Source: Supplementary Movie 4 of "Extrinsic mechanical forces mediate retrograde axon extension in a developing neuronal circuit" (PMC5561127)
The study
The authors film living zebrafish embryos while the olfactory placodes, paired groups of early neurons beside the brain, take shape. They ask how the cells move, how the first axons form, and whether the two are coordinated, using cell tracking, drugs, cell transplants and laser ablation.

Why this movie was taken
It is part of the description of the cytoskeleton in placode cells. A wild-type embryo received transplanted cells expressing Doublecortin-GFP (green), which labels microtubules, so only scattered cells are visible. Single panel, confocal or multiphoton, dorsal view of the head. The dashed white line marks the brain surface and the brain side is labelled; green cells on the other side are presumably placode cells, though not labelled. Filmed from the 18-somite stage to 26 hours post fertilisation, with a frame every 10 min; the printed clock runs from 0 to 770 min. Scale bar probably 25 µm, as in the matching figure panel.

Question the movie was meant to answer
Where are microtubules in these cells, and how do their arrangement and the cells' shape and position change over time?

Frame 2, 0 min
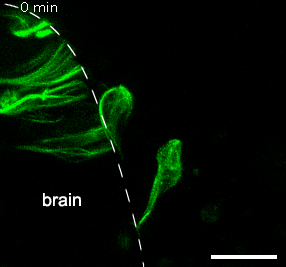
The olfactory placode is assembling beside the forebrain: its early neurons gather into a compact cluster while sending their first axons to the brain. Microtubules stiffen such cells, carry cargo and support growing axons. Doublecortin binds along them, so Doublecortin-GFP shows their layout in the few transplanted cells, although overexpression can itself stabilise or bundle them. An axon could lengthen because its tip advances, or because the cell body moves away from a tip held at the brain; following microtubules, cell bodies and tips together should help separate these.

At the start, the two presumed placode cells are already polarised. The one farther from the brain has microtubules around its cell body, then gathered into a tapering process about 15–20 µm long, if the bar is 25 µm, whose tip reaches the brain surface. This is probably an early axon, or the protrusion that will become one. The other cell lies against the brain, with microtubules curving around a darker interior, probably the nucleus, and converging into a short taper along the brain surface. Inside the brain, long microtubule bundles run inward from the surface, as expected for neuroepithelial cells elongated along their apicobasal axis. One frame cannot show whether either process is growing or anchored.

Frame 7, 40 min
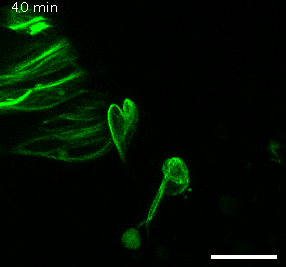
The outer cell is separating into a rounded body and a slender process, looking more like a young neuron, but the process is not lengthening: the body settles toward the tip and reach falls by about 3 µm (if the bar is 25 µm). Its body shortens and rounds while the microtubules form a basket, probably around the nucleus, and feed into parallel bundles down the process. A bright microtubule band divides this basket into two unequal compartments, clearest from 20 min, so the body could be one cell with an offset nucleus or two overlapping cells. From 10 min the tip carries two fine branches that change angle and length but stay near the brain surface. This suggests a tip exploring locally, perhaps already attached, though attachment is untested.

In the cell against the brain, a notch opens opposite the taper and deepens by 20–30 min, leaving two microtubule-lined lobes. No spindle is visible, so division is unlikely; it is either one lobed cell or two overlapping cells, making my earlier count uncertain.

Brain cells keep their long bundles, some bowing around dark ovals, probably nuclei. The filament-free sphere brightening near the tip may be a dying cell or fragment, or a cell entering focus.

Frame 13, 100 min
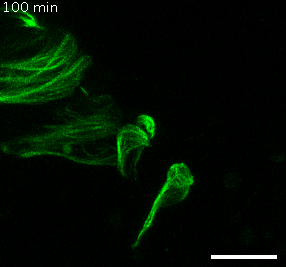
The outer cell is now lengthening its process mainly by tip advance. Its body moves only about 2–3 µm, while the tip extends roughly 8 µm beyond the nearer of the two earlier branch ends (if the bar is 25 µm). This argues against a fully anchored tip over this hour. By 70 min one branch has reached forward with a sharp bend; by 90 min only that branch remains visible, and it then straightens into line with the shaft. Microtubules probably stabilised the winning branch while the other retracted. The body becomes teardrop-shaped, so its earlier rounding was not a lasting step.

Against the brain, the two lobes separate: one becomes a small, rounded, microtubule-rich cap, while the other broadens into an arch with two trailing prongs. The dark gap favours two overlapping cells, although a connection out of focus remains possible. Both shift several micrometres along the brain surface.

The sphere fades without joining the process, so it was probably separate.

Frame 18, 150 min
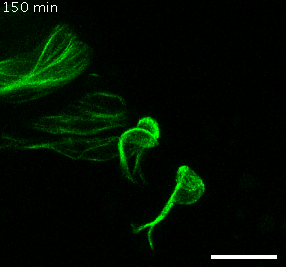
The outer cell has stopped gaining length and is remodelling its tip while its body drifts steadily away from the brain, by about 4 µm (if the bar is 25 µm). By 110 min a second microtubule-filled branch has appeared, correcting my suggestion that one branch had lastingly won. The original tip swings toward the brain, curves and lengthens until 130 min, then shortens and splays, while the other branch persists. Body-to-tip reach stays near 28–30 µm, so body movement is not yet stretching the process. The tip is probably sampling directions, with microtubules entering both branches. The shaft bundle runs along one side of the body to a bright apex, perhaps near the centrosome, and the probable nuclear basket bulges away from the brain.

Against the brain, the cap briefly becomes pointed at 130 min, then rounds again. The arch persists as its prongs shift away from the brain.

Deep in the brain, a compact bright mass at 120–130 min may be a dividing progenitor, but no clear spindle confirms this.

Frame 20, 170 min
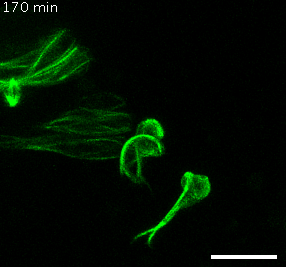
Deep in the brain, a neuroepithelial progenitor is now in mitosis. By 170 min its microtubules form a compact spindle about 10 µm long (if the bar is 25 µm), with bright fibres focused at two poles. The spindle was not visible at 160 min, so it assembled within minutes or came into focus. Its axis lies across the long apicobasal bundles, an orientation known in neuroepithelia to place both daughters side by side within the layer. It makes division more plausible for the 120–130 min mass, though it need not be the same cell.

The outer placode cell straightens its shaft and narrows its fork, while the branch farther from the brain shortens by roughly 3–4 µm. Its body shifts another 2–3 µm, but nearby brain cells shift partly with it, so tissue drift may contribute. Overall reach is unchanged; tension on the shaft or microtubule rebundling could explain the straightening.

Against the brain, the arched cell's prongs converge around a dark, probably nuclear, space, leaving one fine trailing filament.

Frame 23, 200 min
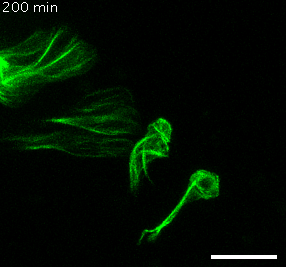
The outer cell now gives the first hint that body movement is lengthening its process. Its body shifts about 3–4 µm farther from the brain while the fork near the tip stays almost in place, so the shaft gains 2–3 µm (if the bar is 25 µm). Neighbouring cells shift outward by a similar amount, so tissue movement may carry the body while the tip is held, perhaps by adhesion. The branch nearer the brain still bends sharply, so any hold is partial. Microtubules now ring a dark, probably nuclear, centre.

Deep in the brain, the spindle's poles separate by about 2 µm and its middle dims by 180 min, suggesting anaphase; interphase-like fibres fan from this region by 200 min. A second bright mass shifts deeper, possibly another progenitor approaching apical mitosis.

Against the brain, the prongs reopen and one lengthens along the surface, so their convergence was transient. The gap to the cap closes, weakening the evidence for two cells.

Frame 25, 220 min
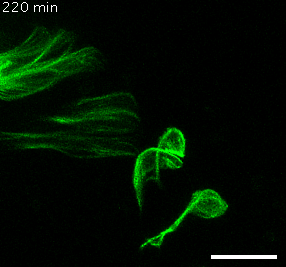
The two placode-side groups now slide together along the brain surface, which argues against body movement stretching the process. The outer cell's body travels about 7 µm (if the bar is 25 µm), mostly parallel to the surface, while its tip shifts only 1–2 µm. The body is therefore brought nearer the tip and the process pivots: body-to-tip reach falls by roughly 3 µm, cancelling the earlier hint of lengthening. The neighbouring arch and cap shift in the same direction, yet the brain bundles barely do, so placode tissue probably moves relative to the brain while the tip is partly held. The sharply bent branch straightens and the fork persists, so the tip is still remodelling. Microtubules keep caging the probable nucleus as the body grows a blunt corner opposite the process.

Against the brain, the cap enlarges and a dark seam reopens beneath it, again favouring two abutting cells. The arch's microtubules gather into a sharper taper along the surface.

Deep in the brain, the bright mass gives way to fibres by 220 min, perhaps mitotic exit or focus loss.

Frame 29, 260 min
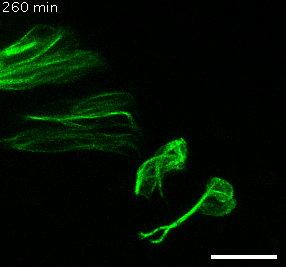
The outer cell lengthens modestly again, and this time body movement contributes. Its body moves about 3–4 µm farther from the brain while the brain-side branch end stays at nearly the same distance from the brain, although it slides 4–5 µm along the surface. Body-to-tip reach grows by 2–3 µm (if the bar is 25 µm), mostly restoring the earlier loss. The brain bundles hardly shift, so whole-tissue drift explains this poorly; a tip held loosely near the brain fits better. Both branches persist and bend, and their growth adds some length. Shaft microtubules increasingly arc across the body, splitting the cage into two domes by 250 min; probably they indent or bypass the nucleus, though an overlapping cell is possible.

Against the brain, the arch's taper frays by 240 min and withdraws roughly 5–6 µm, while its trailing filament extends. The seam is lost among crossing microtubules, leaving cell number unresolved.

A brain-cell bundle sharpens by 260 min and hooks at the surface, resembling a basal process, perhaps brought into focus.

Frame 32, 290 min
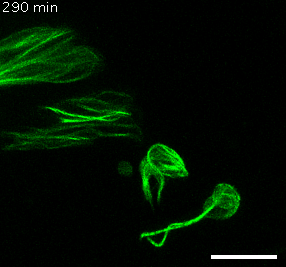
The outer cell holds its main tip while the other branch keeps remodelling. The brain-side branch end stays within about 1 µm (if the bar is 25 µm) as the body shifts roughly 2 µm outward and along the surface; reach hardly changes because the process pivots. This fits a held tip better than the sliding before 260 min, though a simple pause is possible. The second branch straightens by 270 min, then bends back toward the first by 290 min, perhaps because growing microtubules buckle against an obstacle. The body's outline rounds out, but a microtubule arc still crosses the cage, so its two compartments, or two overlapping cells, persist inside.

Against the brain, the cap becomes an almond-shaped microtubule basket, probably around a nucleus, tapering to an apex away from the brain. Its outline crosses the two-pronged arch, strengthening the case for two overlapping cells.

In the brain, the hooked bundle resolves into two crossing bundles. A filament-free sphere appears beside the arch from 280 min; it may be debris or a cell entering focus.

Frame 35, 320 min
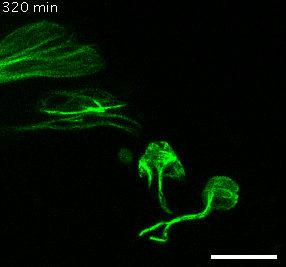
The placode cell against the brain is now building one dominant process while losing another. After 300 min its longer prong advances 6 µm or more within about ten minutes (if the bar is 25 µm), then curves away from the brain; the brain-side prong withdraws gradually. The almond-shaped basket meanwhile reorganises, and its microtubules converge on a bright node that appears to feed the growing prong. This could be an axon emerging, with microtubules redirected into it. The apparent continuity weakens my case for two overlapping cells, but projection could mimic it.

The outer cell's main tip again stays within about 1 µm while its body moves roughly 3 µm along the surface. The shaft kinks sharply at its base, so body displacement mainly bends the process, with little lengthening along its path. A notch reopens opposite the shaft, and the second branch remains folded back.

Inside the brain, the crossing bundles bend and regroup into a bright knot, showing that interphase arrays also remodel within minutes.

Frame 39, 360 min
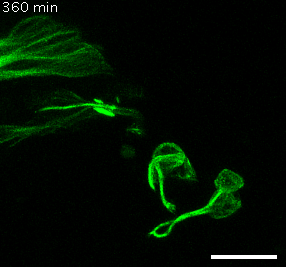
The outer cell shifts with its neighbours instead of stretching from an anchored tip. By 360 min its tip has moved about 3–4 µm away from the brain (if the bar is 25 µm), much as the arch beside it has, and body-to-tip reach falls slightly, so the hold suggested earlier has at least slipped. The basal kink straightens, and the folded branch meets the main tip, forming a loop; in other neurons microtubule loops mark pausing growth cones (PMC4529215). Opposite the shaft, the notch deepens into a waist between two lobes, each a microtubule cage around its own dark centre, and by 350 min their joint outline is roughly 40% larger than at 320 min. No spindle is seen, so two cells sliding out of overlap explain this better than one squeezed nucleus. The shaft bundle skirts the nearer lobe and ends between them, so whose process it is stays open.

Against the brain, the longer prong reaches the outer cell's shaft by 330–340 min, then withdraws roughly 5 µm to a blunt, growth-cone-like end. Whether they touched is unresolved. The brain-side prong regrows by 330 min and persists despite partial withdrawal, so one process has not won. The bright node becomes a transverse bundle.

Near the brain surface, short bundles thicken without forming a clear spindle.

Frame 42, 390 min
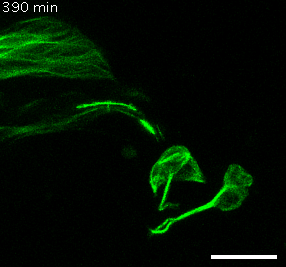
The outer cell now gives its clearest sign of lengthening by body movement. Its body shifts about 3–4 µm, largely away from the brain, while its tip stays within about 1 µm, so reach grows by roughly 3 µm (if the bar is 25 µm). The neighbouring arch moves outward too, but the tip does not follow, so the hold lost before 360 min has probably re-formed. The microtubule loop narrows and the shaft straightens, as tension would predict, though rebundling could do the same. The two-lobed body persists.

In the cell against the brain, the longer prong's blunt end becomes a sharp elbow by 380 min, with a fine side branch reaching toward the outer cell's shaft, then fading. The transverse bundle tilts and converges on a bright outer apex, perhaps near the centrosome, while a third corner sharpens away from the brain.

Near the brain surface, a bright bundle and short rod appear displaced outward by over 10 µm, mostly by 370 min, then slow. Microtubule transport or cell movement is possible, but so is refocusing.

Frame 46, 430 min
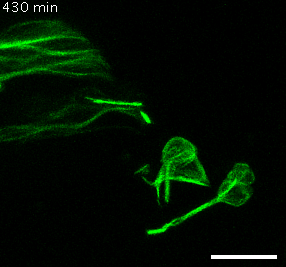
The cell against the brain now puts out a new protrusion toward the brain while its older ones change. A tiny spur beside its brain-side prong at 410 min becomes a curved filament by 420 min. By 430 min, splayed microtubules lie roughly 8 µm beyond the prong's base (if the bar is 25 µm), perhaps in a growth cone whose connection is out of focus. The longer prong loses its elbow and side branch and withdraws about 3–4 µm, while the brain-side prong thins and lengthens. Microtubules also form a straight bundle across to the corner nearest the outer cell and ring a rounder dome, probably around the nucleus.

The outer cell's tip stays within about 1 µm while the exposed shaft gains perhaps 3–4 µm, though reach to the body centre grows by only about 2 µm. Changing body shape therefore explains part of the gain. The tip loop reopens briefly at 400 min, then closes into a single blunt bundle; the two-lobed body persists.

The brain-surface bundle and rod stop moving outward, making sustained transport less likely.

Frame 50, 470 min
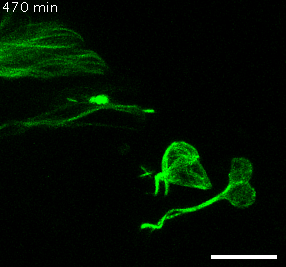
The outer cell lengthens its process again, now with tip advance contributing. Its tip barely moves until 450 min, then shifts about 3 µm by 470 min (if the bar is 25 µm) while the body drifts 1–2 µm the other way, so reach grows by 2–3 µm. The distal shaft also folds into an S, adding path length. Microtubules splay apart beside the bend, which suggests growth or sliding against a resisted tip more than pulling by the body. The waist deepens as the lobes spread, still without a spindle.

Against the brain, the filament linking the cell to the splayed microtubules disappears, and by 460 min they form a small star. This weakens my growth-cone interpretation; another cell is possible. Microtubules fade from the straight transverse bundle and thicken along the brain-facing flank, probably redirected toward the brain-side prong, which thickens but then shortens.

At the brain surface, the long bundle bends, curls by 460 min and becomes a compact mass some 12 µm deeper at 470 min, perhaps a collapsing process being withdrawn.

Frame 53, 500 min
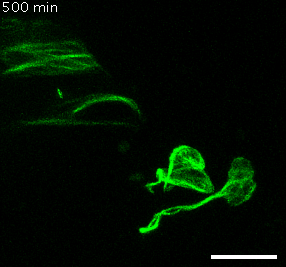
The outer cell now relaxes the bend in its process with little gain in length. Its tip and body each stay within about 1.5 µm (if the bar is 25 µm), so the S mostly unfolds by 490 min without clear advance. Microtubules remain split beside the remaining bend. The waist becomes shallower by 500 min and the bundle fans more broadly into the body, perhaps as its nucleus or an overlapping cell shifts.

Against the brain, the brain-side prong turns toward the brain and extends about 3 µm by 480 min, then withdraws and forks, again sampling rather than committing. Its partner shortens. By 490 min one straight flank bundle crosses directly into that partner, while another leads to the brain-side prong through a bright knob, again favouring two overlapping cells. The star fades without joining either.

At the brain surface, the compact mass vanishes by 480 min, leaving an arched bundle around a dark, perhaps nuclear, space. This weakens my collapsing-process reading; departure from focus is equally possible.

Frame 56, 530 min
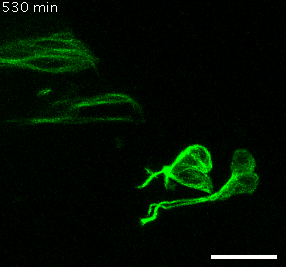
The outer cell's process and body now shift together by about 3–4 µm (if the bar is 25 µm), so reach gains only about 1 µm. The tip moves mostly after 520 min, later than the body. It could be a briefly held tip slipping or dragged by tissue, though the neighbouring cell's outer corner barely moves. Meanwhile the shaft's microtubules separate into two parallel bundles along most of its length, and one ends in a short branch beside the tip by 530 min. The shaft base widens into a funnel reaching the deepening waist, probably by microtubule rebundling around the nucleus or between two overlapping cells.

Against the brain, the knob and flank bundles merge into one node by 520 min, weakening my last argument for two cells, although a second outlined basket keeps it possible. From this node the brain-side prong extends to about 12 µm; its fork resolves, then a new side branch appears, so it is still exploring.

In the brain, the short rod rotates and shifts inward, behaving independently of the bundles.

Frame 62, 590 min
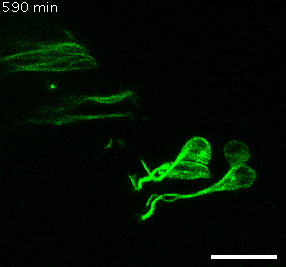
The group against the brain now reads most convincingly as two neighbouring cells, each polarised toward the brain side. From 550 min the single node opens: a bundle from the domed body runs past it to a short, hooked foot, while the lower basket, now elongated, tapers into its own curled apex that seems to feed the exploring prong. By 590 min a dark seam separates the bodies while their bundles cross. The merged node at 520 min was therefore probably overlap in projection. The prong keeps sampling: fine branches splay and regroup, and a straight spike about 6 µm long (if the bar is 25 µm) is prominent by 590 min. The lower cell's outer corner withdraws a similar distance from the neighbouring shaft.

The outer cell's tip ends within about 1–2 µm of its starting position, while its body shifts 3–4 µm along the brain surface; reach barely changes, so the process pivots. Its parallel bundles rejoin, leaving one small eye. Both lobes round around separate dark centres, strengthening the two-cell reading here too.

In the brain, the rod turns until nearly end-on; a midbody remnant is one guess.

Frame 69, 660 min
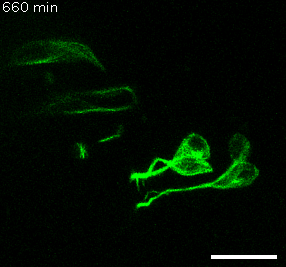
A splayed tuft of microtubules now travels into the brain, behaving like an advancing growth cone. At 600 min it still forms a V with the end of the placode-cell prongs. By 610 min it is separate, and by 660 min it has gone roughly 20 µm (if the bar is 25 µm) at a fairly steady pace. Doublecortin is enriched in distal axons elsewhere, so a dim or out-of-focus shaft may trail it, although a moving fragment is possible. This revives the growth-cone reading I weakened at 470 min.

The two cells against the brain draw their processes together. Their bundles cross at one point, with one arching from 620 min, and rejoin at a shared end, as bundling axons might. The zigzag end straightens, advancing about 2 µm after 650 min with fine side spikes.

The outer cell's tip swings about 5 µm toward the brain cells, mostly in the last ten minutes, but reach barely changes because the shaft straightens while the body stays put.

In the brain, the inner rod fades, and the one near the surface roughly doubles in length, perhaps by refocusing.

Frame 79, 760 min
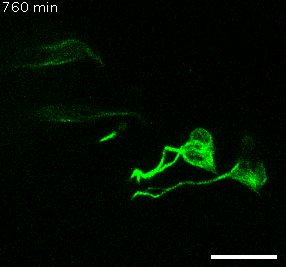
The cells against the brain now lengthen their joined processes largely by body movement. Their bodies shift about 4 µm, outward and along the brain surface (if the bar is 25 µm), while the shared end stays within roughly 1–2 µm. The straight distance from that end to the shafts' crossing grows by about 6 µm, as expected if the tips are held. They stay bundled, although the end still splays and regroups. The lower cell's outer corner reaches the outer cell's shaft by 710 min and stays close.

The outer cell also gains about 4 µm of reach. Its body moves some 3 µm outward while its tip slides about 3 µm along the brain surface and only 1–2 µm farther toward the brain, so its hold is loose. The shaft becomes thinner and its microtubule signal falls by about 40%, while the neighbouring pair keeps its brightness, so bleaching is not the cause. The second lobe fades too, mostly after 730 min, probably another cell leaving focus; it may have had its own process in this shaft, though rebundling is possible. By 760 min the remaining cage opens toward a bright distal focus.

The tuft hardly advances between 660 and 690 min, then moves inward again by about 8 µm in each of the next two intervals: it is splayed at 700 min, a compact spot at 710 min, then gone. This stepwise travel fits a growth cone that pauses and resumes, but with no visible shaft a moving fragment remains possible.

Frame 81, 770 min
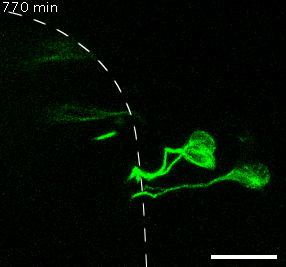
The placode cells end the movie as polarised young neurons whose microtubule-filled processes reach the brain. The overlaid brain surface puts both the shared end and the outer cell's tip about 4 µm inside (if the bar is 25 µm). This suggests axon entry, though in projection they could lie above or below it; at about this age olfactory axons are known to leave the placode as a bundle that first runs between placode and brain (PMC11666240).

In these ten minutes both ends stay within roughly 1 µm while the bodies shift about 1 µm outward. One of the paired shafts straightens, and so does the outer cell's shaft, as mild tension on held tips would predict, although rebundling could do the same. The outer cell's reach is now about 46 µm, against 28–30 µm at 150 min. Almost all of that gain comes from the body, which has moved about 25 µm, mostly away from the brain; the tip has slid along the surface without net advance along the process.

Its microtubule cage closes again into a compact teardrop around the bright distal focus, so the opening at 760 min did not last. The neighbouring cell withdraws its outer corner about 2 µm from that shaft.

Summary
Placode neurons connect to the brain by keeping microtubule-filled processes at its surface while their bodies move away. At 0 min the outer cell already tapers to the brain surface; its neighbours lie almost against it. The outer tip advances by about 100 min, then mostly forks, bends, pivots and slides. Holding is intermittent: the tip slips by 360 min, while body movement lengthens the process clearly by 390 min and again by 760 min. Such lengthening by body movement from tips kept at the brain is described in this placode as retrograde axon extension (PMC11666240).

From first to last frame, the outer body goes from roughly 18 to 42 µm from the surface (if the bar is 25 µm), while its tip stays within about 4 µm of it. Reach grows from about 27 to 46 µm. Tip advance of about 8 µm matters early; after 150 min body displacement accounts for almost all the net gain. The neighbours' bodies also move outward, and their processes join by about 660 min. In the brain, long bundles probably mark neuroepithelial cells; at least one spindle forms by 170 min. What moves the bodies is untested here.

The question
The movie answers this partly: clearly for microtubule layout, less so for causes. Microtubules cage the probable nucleus and converge into bundles running along the process to its tip (0, 200 and 770 min). The outer cell changes from a short taper to a rounded body with a forked shaft (200 min), then a looped tip (360 min), an S-shaped shaft with split bundles (470–500 min) and finally a long slender process (770 min). Its body ends far from the brain while its tip remains near it. The outer body is probably two overlapping cells: a band divides its cage from the start, two cages part by 340 min, and one fades after 730 min. The shaft may therefore hold two processes, and its reach is an estimate for the pair. Few cells, overlapping bodies, uncertain depth and possible Doublecortin stabilisation limit the answer; tension is inferred, not measured.

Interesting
Microtubules concentrate in the outer body opposite its axon at 760–770 min. This could mark a centrosome and an emerging dendritic pole, since olfactory neurons grow dendrites opposite their axons; in zebrafish retinal ganglion cells the centrosome stays in the apical process while the axon grows from the opposite side (PMC1636330). Confidence is low, as overlap could brighten the spot. Imaging a centrosome marker with a membrane marker would test it.

Two neighbouring processes cross, then share an end from about 660 min, staying together as their bodies move. They may be fasciculating axons sharing an attachment. Confidence is moderate for association, low for adhesion. Differently coloured membranes would separate the cells; cutting one process would show whether the other's tip still holds.

A splayed microtubule tuft leaves the end of these processes after 600 min and travels about 35 µm into the brain by 710 min, with a pause near 660–690 min. It may be a growth cone, where Doublecortin is abundant (PMC8675249), but no shaft trails it, so confidence is low. A membrane marker imaged through depth would show whether it is connected.

The outer tip's microtubules form a loop by 360 min that narrows by 390 min as the process lengthens, then an S-bend by 470 min that mostly unfolds by 490 min. This could reflect alternating compression and tension, or a pausing growth cone. The shapes are clear, the mechanics uncertain. Filming EB3 comets and membrane, and measuring recoil after shaft ablation, would distinguish these.

